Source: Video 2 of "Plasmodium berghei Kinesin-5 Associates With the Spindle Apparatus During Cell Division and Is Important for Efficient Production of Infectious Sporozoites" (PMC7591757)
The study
The authors delete the gene for the motor protein kinesin-5, or tag the protein with GFP, and follow the parasite through its stages in mouse blood, mosquito and cultured liver-stage host cells, to learn where the protein is and what it does.

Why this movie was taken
It is part of a motility assay comparing knockout sporozoites with the parental line (WT-GFP, shown in a separate video). This one shows a Δkinesin-5 sporozoite, isolated from mosquito salivary glands 21 days after infection, in RPMI medium with 3% bovine serum albumin between a glass slide and cover slip (other videos use Matrigel). Single panel, differential interference contrast, 63x objective; no fluorescent marker is shown. The methods give one frame every 1 s for 100 cycles, matching the 100 frames here. The white bar is unlabelled; the paper's matching figure uses a 5 µm bar.

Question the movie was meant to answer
What are the shape and motile behaviour of a sporozoite without kinesin-5, if it moves at all, over about 100 s?

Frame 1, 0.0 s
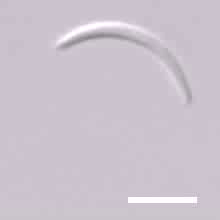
This is a single malaria sporozoite, the form a mosquito injects into skin, and it has been built without kinesin-5. In sporozoites generally, 16 microtubules beneath the inner membrane complex run back from the apical polar ring to about the nucleus at mid-cell (PMC6669926). They help make the pellicle rigid and the cell polarised, though they do not span its rear half. Gliding is driven by myosin A anchored in that complex. It pulls on short actin filaments coupled to surface adhesins such as TRAP, so adhesins gripping the substrate move rearward and the cell slides forward, apical end first. On flat glass the fixed curvature turns this into circling, and serum albumin helps activate it.

Kinesin-5 elsewhere is mainly a spindle motor that slides microtubules apart, so its loss might affect the nuclear divisions that produce sporozoites in the oocyst, or the microtubules that shape them. The movie tests whether a knockout cell that reached the salivary gland can still move.

Here the parasite has a smooth, slender, evenly curved body with tapered ends, about 12–13 µm along the arc if the bar is 5 µm. That is ordinary sporozoite form, so this cell's shaping machinery probably assembled well. Both ends look in focus, suggesting it lies flat near the glass, but one still cannot show adhesion, gliding or which end is apical.

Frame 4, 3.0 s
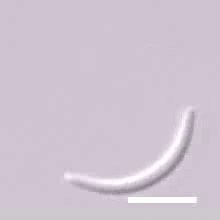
The knockout sporozoite is gliding, and quickly. In 3 s it slides about one body length along a circular path, until its rear tip reaches roughly where its front tip began. The body follows the leading end through the same curve instead of swinging about a fixed point, which argues against drift or passive pivoting and for substrate-coupled sliding. The leading end is therefore presumably apical, with myosin A driving actin-linked adhesins rearward and their release at the back letting the tail follow.

If the bar is 5 µm and frames are 1 s apart, it averages about 4 µm/s. That is above the 1–3 µm/s usual for salivary gland sporozoites, so the calibration deserves caution. Advance is shorter in the last second, perhaps because adhesions release more slowly, though one step proves little.

The crescent keeps nearly the same curvature, as expected if subpellicular microtubules set the turning radius. In this cell at least, gliding does not require kinesin-5.

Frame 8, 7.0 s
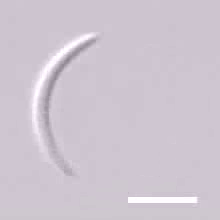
The sporozoite continues gliding in the same direction without visibly stopping or reversing, so the attachment and release of its adhesions must be keeping pace with the motor. It advances about one more body length in 4 s, and its tail ends up roughly where its leading tip began. Its long axis turns by about 130° along the way, and at that rate a full circle would take around 11 s.

Pace varies: roughly 3 µm/s for the first two steps, then about 3.5 µm/s, if the bar and timing hold. The earlier slowing was therefore temporary. Both ends slow and quicken nearly together and the end-to-end distance barely changes, which gives no sign of the tail stretching out behind. That does not show where the drag changed, because a stiff cell slows as a whole wherever it is held. In other sporozoites traction is largest at the rear and a drop in peak traction precedes a burst of speed (PMC12884444), so changing rear release is as good a guess as changing motor force. The preserved crescent fits an intact subpellicular cytoskeleton, so this knockout cell sustains productive gliding, not just a single burst.

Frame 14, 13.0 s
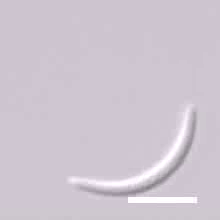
The knockout sporozoite keeps gliding in the same turning sense and has nearly completed a full circle since about 3 s, close to the earlier 11 s estimate. It slides roughly 22 µm in 6 s, about 3.7 µm/s if the bar and timing hold. The tail follows the front around a loop about 12 µm wide, so traction is still being turned into forward travel, presumably by myosin A and cyclic adhesin turnover.

Steps are uneven: long at the start and end (about 4.5–5 µm), shortest just before the last one (under 3 µm). Front and rear move almost equally each time, and the end-to-end distance stays near 10 µm. The body therefore does not stretch and recoil, but brief drag and release at the rear of so stiff a cell would look the same, as would changes in motor force or irregular frame intervals.

The lasting crescent and unbroken turning sense fit a stiff, chiral subpellicular cytoskeleton that does not need kinesin-5. Local fading follows body orientation in DIC, so it is not evidence of detachment.

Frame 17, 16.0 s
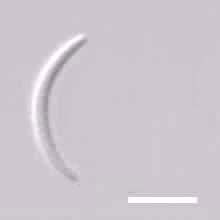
The knockout sporozoite is in a fast, even phase of gliding, with no visible stall or reversal. Each one-second step carries it roughly 4 µm, if the bar and timing hold, and its tail arrives almost where its front was at 13 s. The long axis turns by about 125°, in steps of about 40–45°. At that pace a circle would take nearly 9 s, quicker than the earlier 11 s.

The unevenness seen before is therefore not a fixed stick-slip rhythm, at least at this sampling. The motor and adhesin turnover are probably well matched over this stretch. In other sporozoite studies, delayed adhesion release produces stop-and-go movement; here the rear follows closely and the end-to-end distance stays near 10 µm.

The body's bend has a radius of about 6 µm, matching the 12 µm loop, so the cell slides along its own contour. This supports the stiff cytoskeletal crescent steering the path, while myosin A presumably supplies the force without kinesin-5.

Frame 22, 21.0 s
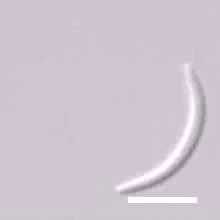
The knockout sporozoite keeps gliding in the same turning sense, but its pace has become uneven again, so the even stretch to 16 s was brief. If the bar and timing hold, its one-second steps are about 4.5, 4.9, 3.6, 4.5 and 3.1 µm, averaging just over 4 µm/s. It turns roughly 205° in 5 s, so a circle still takes about 9 s.

The tail speeds up and slows with the front in every step, and the end-to-end distance stays near 10 µm, even in the slowest one. The cell thus moves as one stiff piece: motor force or grip changes from second to second, but its shape does not reveal whether that happens at the front, the rear or all along. Uneven frame intervals would look the same.

The front third looks slightly straighter than the middle at 21 s, but the crescent holds overall and stays on a loop of similar width. Its stiff cortex, presumably including the subpellicular microtubules, still seems to guide the path without kinesin-5.

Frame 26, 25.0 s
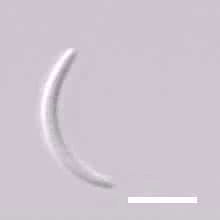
The knockout sporozoite glides on in the same turning sense but has eased off, so the faster 9 s circling did not last. If the bar and timing hold, its steps are about 3.2, 4, 2.6 and 3.4 µm, averaging 3.3 µm/s. It turns roughly 135° in 4 s, which puts a circle back near 11 s. The tail ends almost where the front was at 21 s, so the cell has again advanced about one body length along its own track.

Front and tail slow together, and the ends stay about 10 µm apart, so the body is not being stretched. Motor output, or the grip of adhesions somewhere along the cell, probably drifts over several seconds. The front third remains a little straight at 22 s but is curved again by 25 s, perhaps a small elastic flex as the tip finds new contacts.

Since 3 s the cell has completed more than two circles without a visible stop, which suggests its adhesion cycle can be sustained without kinesin-5.

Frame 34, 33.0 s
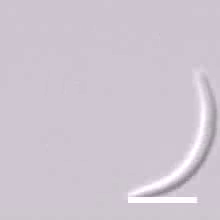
The knockout sporozoite has slowed further without stopping or reversing, and this is its slowest stretch so far, followed by a rebound. If the bar and timing hold, it drops from nearly 4 µm/s just after 25 s to under 3 µm/s by 29–30 s, makes its shortest step of about 1.6 µm from 30 to 31 s, then covers about 2.5 and nearly 4 µm. It turns about 225° in 8 s, so a circle would now take close to 13 s.

The tail slows and recovers with the front, and the ends stay 10–11 µm apart even at the slowest point. Propulsion therefore weakened or drag rose, then reversed. A firmer hold by rear adhesions is possible, since a stiff cell would slow as a whole, and in other sporozoites traction is strongest at the rear (PMC12884444). Uneven frame timing remains possible, though a decline over several seconds makes it less likely to be the whole explanation.

At 33 s the front third again looks slightly straighter than the middle, which stays firmly curved.

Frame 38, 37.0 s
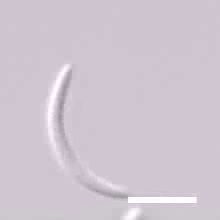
The knockout sporozoite has regained its pace, gliding on in the same turning sense at about 3.3 µm/s if the bar and timing hold. It has again advanced one body length, its tail lying almost where its front was at 33 s. It turns about 125° in 4 s, so a circle takes roughly 11 s again. The earlier slowing was therefore reversible rather than the start of fatigue or arrest.

Its steps are about 3.2, 2, 4.5 and 3.3 µm: one dip, then a surge. Front and tail share both and stay about 10 µm apart, so thrust or grip probably fluctuates, though a short frame interval followed by a long one would look identical. The front third stays rather straight to 36 s, then bends inward by 37 s.

From 35 s an elongated body crosses along the field edge in a nearly straight line at about 4–4.5 µm/s. By 37 s its long axis is clearly tilted across its direction of travel, so it is probably a cell or debris carried by moving medium rather than a second sporozoite gliding along its own contour. It passes near the tail without visibly disturbing this cell, which fits a sporozoite held to the substrate.

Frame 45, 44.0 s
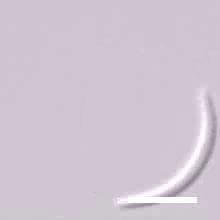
The knockout sporozoite holds the same turning sense and a usual average pace, but its second-to-second advance is still uneven. It averages about 3.4 µm/s, if the bar and timing hold. It dips to about 2.5 µm from 39 to 40 s, jumps to about 4.2 µm in the next second, runs near 3–3.4 µm, then surges to about 4.3 µm in the last second. It turns roughly 240° in 7 s, or a circle in about 10.5 s. The tail follows these changes and the ends stay just over 10 µm apart, so the adhesion cycle keeps up even as propulsion or grip varies.

At 44 s the front third looks rather straight again. The front was near this part of the loop at 21 and 33 s too, so something local in the glass or its protein coat could contribute. But it also looked straight at 35–36 s on a different part of the loop, so a lasting feature of the cell, or orientation-dependent DIC shading, is at least as likely.

The drifting body advances a further 4 µm or so by 38 s, then leaves view.

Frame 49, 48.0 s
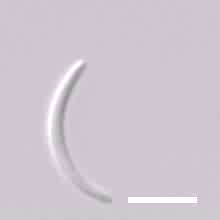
The knockout sporozoite keeps gliding in the same turning sense and completes its fourth circle since about 3 s. It settles slightly, then speeds up: steps of about 3.2, 2.9, 3.5 and 4 µm, if the bar and timing hold. Its axis turns about 130° in 4 s, so a circle takes 11 s, and its tail ends almost where its front was at 44 s. The ends stay 10–10.5 µm apart, so rear release still appears to keep pace with the front; the tail is harder to place at 47–48 s beside the bar and an abrupt compression edge.

The straight front third persists at 45 s and regains its bend by 47–48 s. The middle of the body remains clearly curved as it crosses the stretch where the front had straightened. A local surface difference alone therefore does not explain the flex. The front may simply be built less curved than the middle. A softer front is a weaker guess, because in sporozoites generally the microtubules lie in the front half of the cell (PMC6669926).

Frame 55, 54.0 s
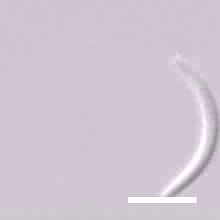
The knockout sporozoite keeps gliding in the same turning sense. Its axis turns about 195° in 6 s, so a circle still takes about 11 s. If the bar and timing hold, the front's steps are about 3.3, 3.1, 3.7, 2.8, 2.9 and at least 4.4 µm, since the tip may now be hidden by the bar. The tail shows the same dip and surge, and the ends stay 10–10.5 µm apart, so rear adhesions still seem to release in step with the motor.

The tail passes through each place the front occupied about 4 s earlier. The cell is therefore sliding along its own track, with little sideways slip.

At 54 s the visible front third again looks rather straight, but its tip reaches the bar and the front also looks straight at 52–53 s, earlier on the loop. This does not strengthen a once-per-lap surface cue; a front that is less curved throughout would give the same picture.

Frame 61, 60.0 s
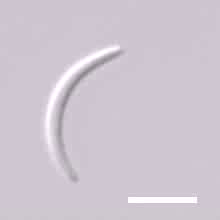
The knockout sporozoite sustains the same one-way glide and has now completed about five circles since 3 s, so its thrust and adhesion turnover show no sign of running down. If the bar and timing hold, it averages 3.3 µm/s and its axis turns about 190° in 6 s, keeping a circle near 11 s. Most steps are 2.5–3.5 µm, with one surge of about 4.5 µm from 56 to 57 s. The tail surges just as far and the ends stay 10–10.5 µm apart, so the cell does not stretch and snap back. A brief rise in thrust, a rupture of rear adhesions under a stiff body, or a longer frame interval would all fit.

The front third looks fairly straight through 57 s, then again somewhat at 60 s on the opposite side of the loop. That counts against a once-per-lap surface cue. The crescent may simply be built with a flatter front, with small elastic flexing added.

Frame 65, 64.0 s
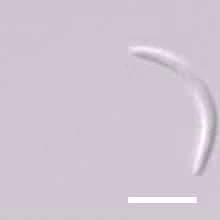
The knockout sporozoite glides on in the same turning sense, dipping briefly and then recovering, so adhesion and motor output still adjust without stalling. If the bar and timing hold, the front's steps are about 2.5, 3.7, 4.1 and 3.3 µm, the last perhaps slightly underestimated because the tip ends at a compression edge. The axis turns about 130° in 4 s, again near 11 s per circle. The tail shows the same slow start and recovery, the ends stay 10–10.4 µm apart, and the tail finishes almost where the front was at 60 s. Rear adhesions are probably still releasing in step with forward traction.

The body seems interrupted at 63 and 64 s, but the gap stays at one place on the loop while the cell slides through it. It is therefore orientation-dependent DIC contrast, not a constriction. The front third again looks fairly straight at 62–63 s, at yet another part of the loop, which further favours a front built flatter than the rest over a local surface cue.

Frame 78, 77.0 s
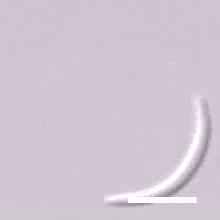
The knockout sporozoite completes another full lap without stopping or reversing, so substrate-coupled gliding is being sustained. At 75 s its front returns to within a fraction of a micrometre of its 64 s position, again giving an 11 s circle. That close return fits a stiff crescent setting the same turning radius each time, with adhesions preventing much sideways slip.

If the bar and timing hold, its pace dips sharply to about 2 µm from 67 to 68 s, averages about 2.8 µm/s between 66 and 70 s, then about 3.5 µm/s to 77 s, with steps from 2.7 to just over 4 µm. The tail keeps up and the ends stay 10–10.5 µm apart, so propulsion or grip still fluctuates without stretching the cell. The front third looks straighter at 73 and 77 s, on different parts of the loop, as expected of a crescent with a flatter front.

A round body about 1 µm wide enters by 69 s, crosses the loop in a nearly straight line at roughly 4 µm/s just ahead of the front, and is gone by 73 s. It comes from outside the field, so it is a drifting particle rather than material shed by the cell. The sporozoite keeps circling as it passes, so it is gripping the glass and not being carried by the medium. Both move farthest from 70 to 71 s, a hint that this frame interval was long and that some of the cell's unevenness is timing.

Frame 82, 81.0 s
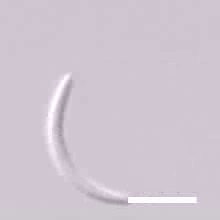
The knockout sporozoite briefly loses pace, then recovers, without stopping or reversing. If the bar and timing hold, its front moves about 2.8 µm, then only about 1.7 µm from 78 to 79 s, as short a step as the one from 30 to 31 s, before 3.3 and 4 µm. Its axis turns about 115° in 4 s, equivalent to a 12–13 s circle, and its tail ends short of where the front was at 77 s.

The tail slows and recovers with the front, and the ends stay about 10–10.5 µm apart, so thrust fell or drag rose without stretching the cell. The extreme tip is straight or bent slightly outward at 78 s, just before the slowest step. Resistance at a front contact is possible, but similar flexes have occurred without such slowing. A firmer rear hold or a short frame interval would look the same.

The bead-like tip at 79 s is not a piece pinching off: the apparent gap stays nearly in place as the body slides through it, again pointing to DIC contrast.

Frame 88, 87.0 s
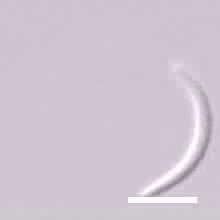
The knockout sporozoite speeds up again in the same turning sense, so the slowdown at 79 s was another reversible dip rather than a loss of motility. If the bar and timing hold, the front's steps are about 2.6, 2.5, 4.5, 3.2, 3.8 and 4.9 µm, averaging 3.6 µm/s. Its axis turns about 220° in 6 s, or a circle in about 10 s. Wherever the tail is visible it matches each surge, and the ends stay near 10 µm apart, so the cell does not stretch before it speeds up. Either thrust rises or holding adhesions let go, which in other sporozoites happens mainly at the rear (PMC12884444). Uneven frame intervals remain possible.

At 87 s the front third looks straight at nearly the same place on the loop as at 54 s, three laps earlier. It also looks straighter around 85 s, earlier on the loop, so a generally flatter front remains the simpler reading, with a local surface cue possible but unproven. The middle stays firmly curved.

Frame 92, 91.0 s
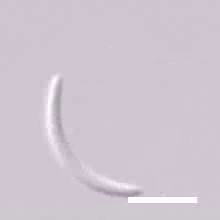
The knockout sporozoite settles back to its usual pace in the same turning sense, so the surge at 87 s, like the earlier dips, was temporary. If the bar and timing hold, its front's steps are about 3.5, 2.8, 3.5 and 3.3 µm, and its axis turns about 130° in 4 s, again near 11 s per circle. It has now made roughly eight circles since 3 s. The tail moves a steady 3 µm or so each second, and it ends almost where the front was at 87 s, so rear adhesions are probably still releasing as fast as the motor pulls.

The straight front third persists through 88 and 89 s, then bends inward by 90–91 s. Because the straightness travels with the front over about 6 µm of track, a single small patch on the glass cannot be holding it straight throughout. A flatter front that flexes slightly as its contacts turn over is a plausible guess, with fading DIC contrast at the tip adding to the effect. The middle stays curved, so the path keeps its radius.

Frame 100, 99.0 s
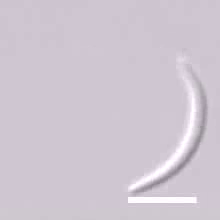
The knockout sporozoite ends the recording still gliding in the same turning sense, but with another abrupt loss of pace. If the bar and timing hold, it averages a little over 3 µm/s to 98 s, then moves only about 1.7 µm in the last second, as little as at 79 s. Its tail slows equally and the ends stay 10–10.5 µm apart, so thrust fell or drag rose somewhere along a stiff body, or that frame interval was short. Whether it recovers is not recorded.

The front third looks straight again at 98 s and was also straight at 96 s on another part of the loop. Over the whole recording the front third bends least, about 7.6° per µm against 10–10.7 in the middle and rear. The straightness is therefore mainly a lasting feature of the crescent, clearest where DIC contrast fades, rather than a response to one place on the glass.

After nearly nine circles since 3 s, this cell shows that crescent shape and sustained gliding can exist without kinesin-5. One cell cannot show how many knockouts form or move normally.

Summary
Sporozoites glide when myosin A, anchored beneath the membrane, pulls actin-linked adhesins such as TRAP rearward against a substrate. A stiff pellicle, with subpellicular microtubules from the apex to about mid-cell (PMC6669926), holds the cell in a crescent, so on flat glass it circles. That mechanism is known from other work; unlabelled DIC shows only the resulting shape and motion.

This knockout cell was an intact crescent at 0 s and already gliding by 1 s. It circled in one sense, without a visible stop or reversal, to 99 s, making just over nine laps of about 11 s each. If the bar is 5 µm and frames are 1 s apart, it averaged about 3.4 µm/s on a loop roughly 12 µm wide. Its pace rose to about 4 µm/s or more in the first 2 s, around 13–21 s and near 87 s. Its shortest one-second steps, about 1.6–2 µm, came at 30–31, 67–68, 78–79 and 98–99 s. It recovered each time except at 99 s, where recording ends. The tail followed the front and the ends stayed about 10 µm apart, so adhesions probably released as fast as new ones formed.

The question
The movie answers clearly for this cell and partly for the knockout. A sporozoite without kinesin-5 has a smooth, slender, tapered crescent (0 s) and moves: it slides along its own contour from the first second and is still circling at 99 s. The 64 and 75 s frames show the front returning to the same place one lap later. Kinesin-5 is therefore not strictly required for sporozoite shape or sustained gliding. In the paper's separate parental-line movie, one sporozoite circles in the same displayed sense, also with laps of about 11–12 s and similar step-to-step unevenness, on a somewhat wider loop. Neither the pace nor its unevenness therefore looks peculiar to the knockout. One cell per line, perhaps chosen because it moved, cannot show whether average speed, the fraction of motile cells or sporozoite number is normal. This movie also does not test Matrigel migration or infectivity.

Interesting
The front third is flatter than the rest throughout, about 7.6° per µm against 10–10.7 in the middle and rear. It appears straightest where DIC contrast fades, and not at one fixed place on the loop. The parental cell's front is also flatter than its middle. A built-in shape is likelier than a surface cue, and I am moderately confident. A softer front is hard to square with microtubules lying in the front half. Fluorescent outlines with labelled microtubules would test this.

Speed changes about threefold, with front and tail changing together. A stiff body moves as one, so this does not locate the cause. In other sporozoites traction is greatest at the rear and speed peaks follow a drop in peak traction (PMC12884444), so intermittent rear release is a good candidate beside changing thrust. Some single steps may be frame timing: a particle drifting through at 69–72 s also moves farthest when the cell does. The slowdown over several seconds to 32 s is firmer. Timestamped traction microscopy would separate these.

The cell always turns clockwise as displayed, as does the parental one. Sporozoites are known to circle mainly counterclockwise, and those with fewer microtubules turn clockwise more often (PMC6669926). Since both lines match here, the view is probably from the other side or mirrored, and chirality looks preserved. The loop's centre wanders by about 1.5 µm, mostly between 22 and 50 s, so the cell does not strictly retrace its own trail. Recording which glass surface it grips and scoring many cells of both lines would help.

